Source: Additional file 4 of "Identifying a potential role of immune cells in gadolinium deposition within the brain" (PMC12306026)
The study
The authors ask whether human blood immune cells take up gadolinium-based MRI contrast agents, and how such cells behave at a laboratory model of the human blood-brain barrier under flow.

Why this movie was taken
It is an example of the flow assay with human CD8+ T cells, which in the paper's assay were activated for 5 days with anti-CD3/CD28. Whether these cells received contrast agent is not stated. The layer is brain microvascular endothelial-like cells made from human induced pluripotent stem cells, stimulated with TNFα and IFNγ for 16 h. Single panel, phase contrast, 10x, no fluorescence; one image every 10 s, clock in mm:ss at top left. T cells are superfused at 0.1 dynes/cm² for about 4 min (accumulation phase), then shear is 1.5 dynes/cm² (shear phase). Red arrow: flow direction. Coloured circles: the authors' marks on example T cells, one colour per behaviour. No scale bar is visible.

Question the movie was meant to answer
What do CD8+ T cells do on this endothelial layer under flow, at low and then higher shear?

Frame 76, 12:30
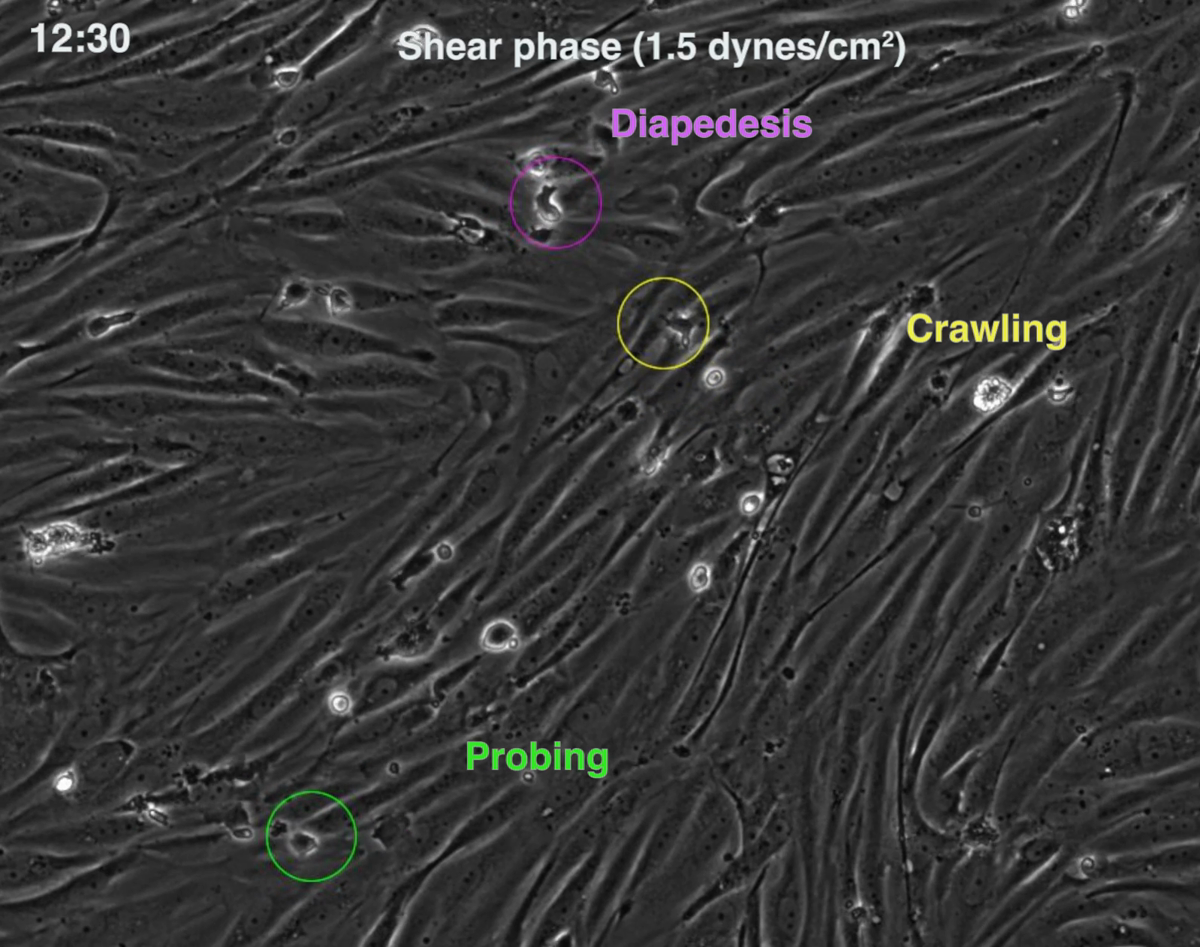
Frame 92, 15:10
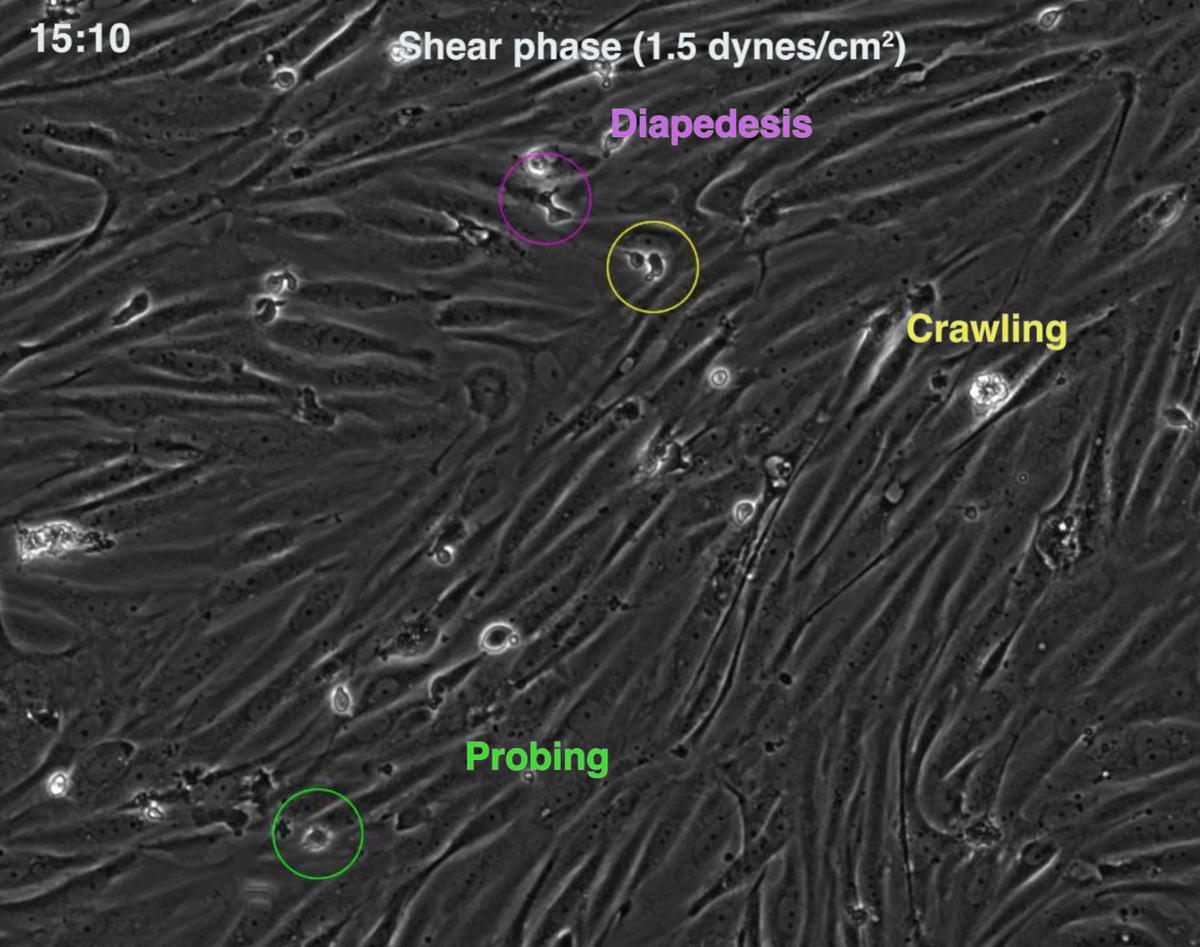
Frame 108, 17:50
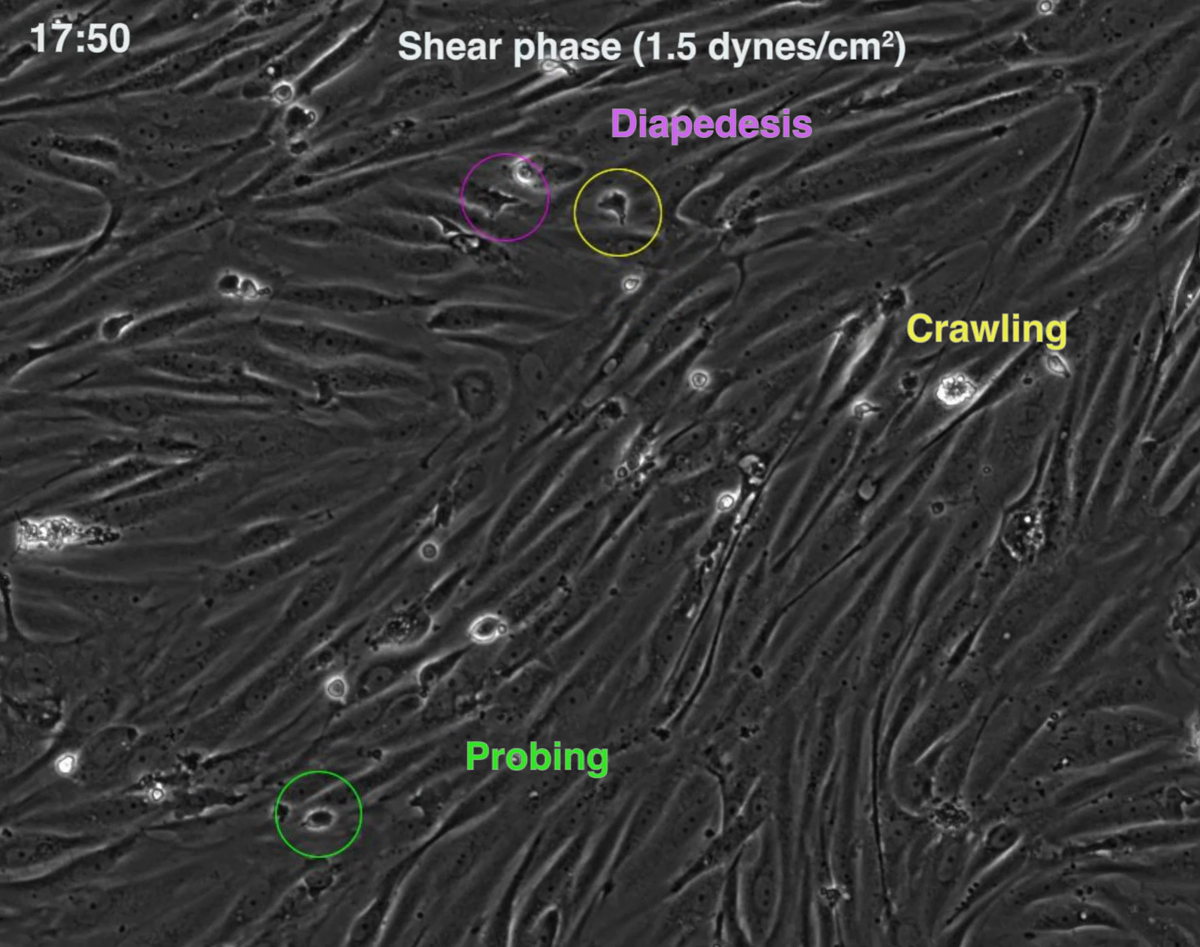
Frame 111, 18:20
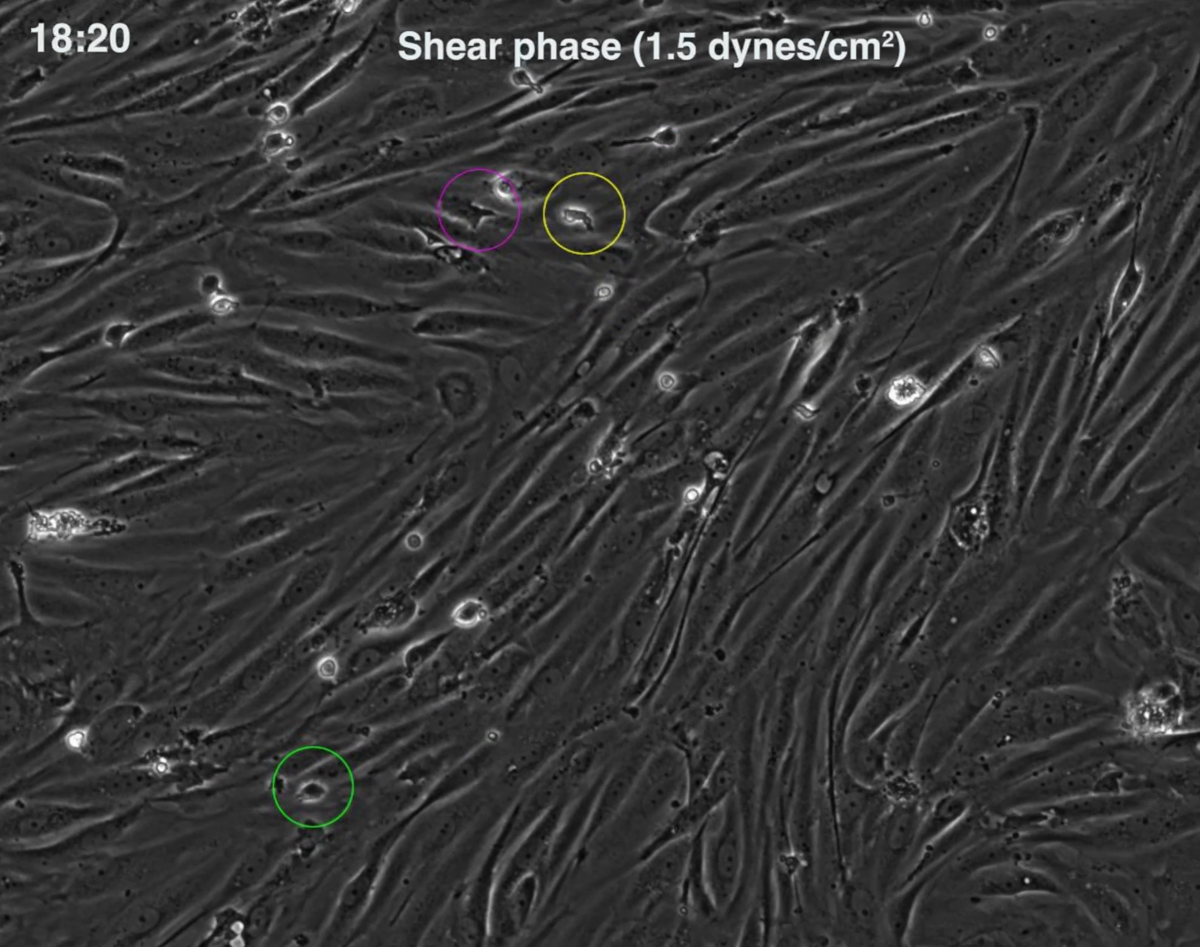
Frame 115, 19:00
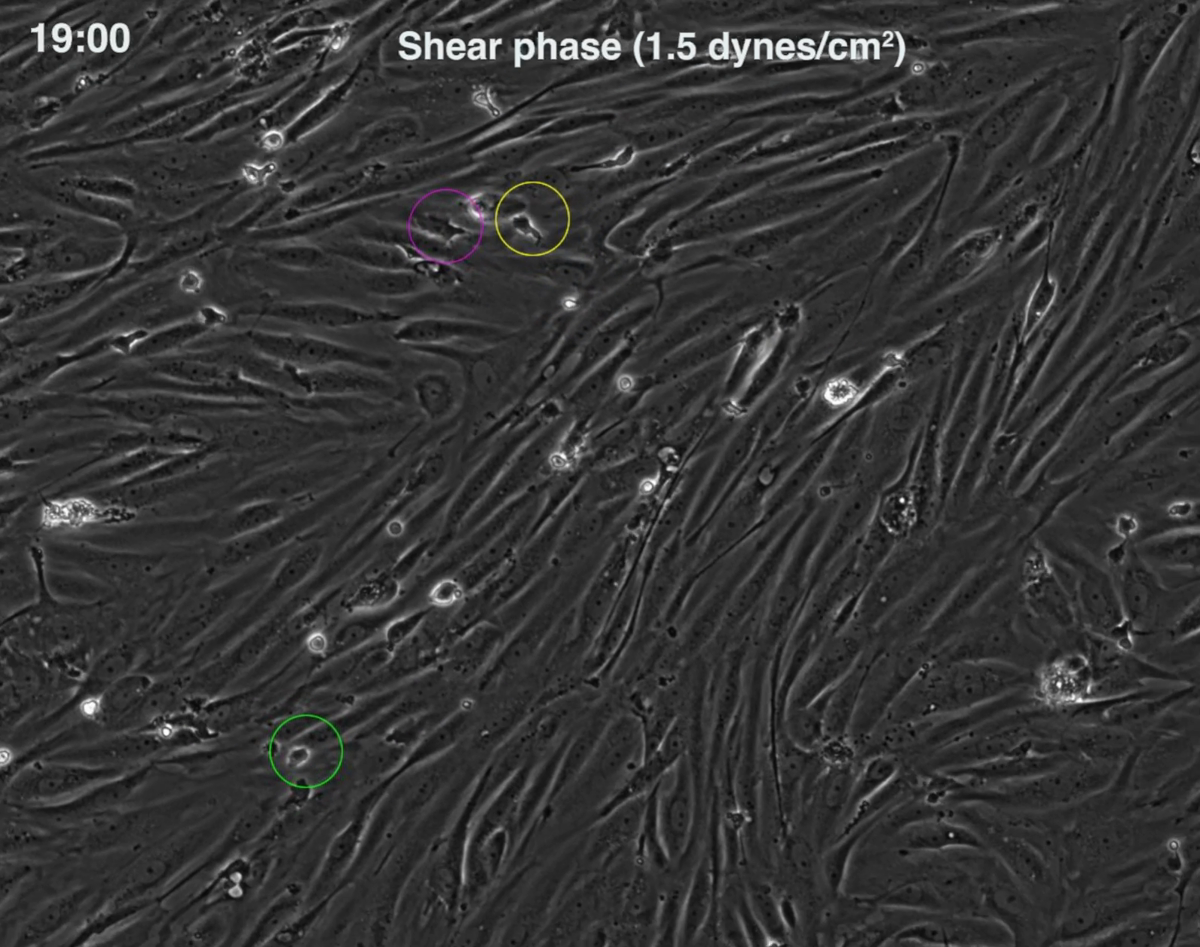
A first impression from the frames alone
T cell darkening has a reversible form and a one-way form. The crawler goes dark and regains a bright rim at about 14:00-14:20 and again at 17:50-18:20. The diapedesis cell loses its bright lobe stepwise from about 13:50 to 16:30 and, by the notes, stays dark to the end. Phase-dark T cells are read as transmigrated in this type of assay, so reversible darkening could cause miscounts, or it could reflect aborted entry or return. That the two time courses differ is seen; flattening on top versus passage is inference.

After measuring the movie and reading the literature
Crawling immune cells darken reversibly; crossing cells do not
In two recordings, the marked crawling cell repeatedly went dark and regained brightness while the marked crossing cell lost its bright body once, a difference that a published protocol already describes as a way to avoid miscounting flattened cells as crossing ones.

The test that would decide the mechanism, a z-stack with labelled membranes, cannot be run on these files. What follows rests on four circled cells in two recordings, chosen by the authors.

A cell on an endothelial layer looks bright in phase contrast when tall and dark when thin or below the layer. The first reader noticed that the circled crawler darkens and recovers, whereas the circled diapedesis cell darkens once. This holds for 2 of 2 crawlers and 2 of 2 diapedesis cells; 2 of 2 probing cells stayed bright at the sampled frames.

In the main movie, over the fixed-zoom frames 42-106, the crawler is bright to 09:10, dark 09:30-12:10, partly recovered, dark 13:10-14:00 and bright at 14:10. Its median dark body runs 0, 128, 57, 177 and 34 px; the same path read at another time gives 18 px or less. It darkens at 17:10 and recovers by about 18:10, but another cell collides with it at 14:50-17:20, so that recovery carries an identity caveat. Recoveries do not reach the first brightness, and mean rim brightness failed to separate the states. No static control follows the episodes, although two drift slowly.

The diapedesis cell loses its bright lobe mainly at 14:40-16:30 while a narrow dark part stays in place. No lobe returns by 25:00, though a small bright corner persists.

The second recording shows the same pair of behaviours; a late rise in bright pixels there lies at the edge of the measured area, not in the cell. It is the only replicate: as decoded, the movie captioned monocytes is this recording re-encoded, and the PBMC and CD4 movies share the other (mean differences 0.74 and 1.3 grey levels against 23 between unrelated movies). Which cell type is shown cannot be settled from the files; supplement reordering may explain it.

The likeliest cause is flattening and contraction on the luminal surface for the crawler and passage for the other; this is inference from shape and movement. Partial entry and withdrawal is not excluded.

The source paper gives no phase-contrast criterion in the passages read, and Fig. 5 plots percentages only. Fig. S6 was read by legend only. The phenomenon is in print: PMC9254146 names flat untransmigrated cytotoxic T cells as a false positive that turns dark and then bright again. It calls this very rare in controls and crossed cells compact, which the second recording's large crossed cell does not fit. What is left is two examples on a different endothelium; frequency and any effect on scoring were not measured.

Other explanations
Partial entry and withdrawal (aborted diapedesis, deep probing): about 0.15. For: dark body with a bright tail outside it, some recoveries only partial. Against: long movement while dark; shape change alone explains the contrast. The deciding test (z-stack with labelled membranes) cannot be run here.
True return from below: about 0.03. Against: rapid whole-body recovery without a fixed pore; PMC9254146 reports no resurfacing in its system.
Focus drift or display change: below 0.01 as the cause; static controls do not follow the episodes and the two cells change at different times.
Identity swap at the 14:50-17:20 collision: about 0.25 (my estimate) for the second recovery only; it does not touch the 14:10 recovery.
Cells not CD8+ T cells: open, since the same recording is captioned as monocytes. It leaves the contrast observation intact but limits any cell-type claim.

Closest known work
Nearest: PMC9254146 (opened), human cytotoxic T cells on inflamed HUVEC under flow, phase contrast. Same: crossed cells turn consistently dark; flat untransmigrated cells are a named false positive (Methods video S9), go dark and brighten again; users are told to follow each cell. Differs: HUVEC rather than iPSC-derived brain endothelium; very rare in controls there, present in 2 of 2 circled crawlers here; crossed cells compact there, one large and flat here. What is left as new: only the endothelium and these 2 examples.
PMC8121105 (opened): T cell diapedesis across mouse brain endothelium under the same shear with junctional GFP; no reversible darkening in the passages read.
PMC5810271 (opened): mentions reverse migration after subendothelial crawling as a possibility; no phase-contrast criterion in the passages read.

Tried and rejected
Mean rim brightness: did not separate states. Automatic linking of moving cells to count reversals: tracks broke up and mixed with endothelial edges. Bright-peak count to decide which cell type is shown: dominated by endothelial edges, 454 peaks before any cells arrive. Focus drift as the cause: rejected. Additional files 2 and 5 as extra replicates: rejected as duplicates. Late re-brightening of the second diapedesis cell: rejected, signal lies at the ROI edge.

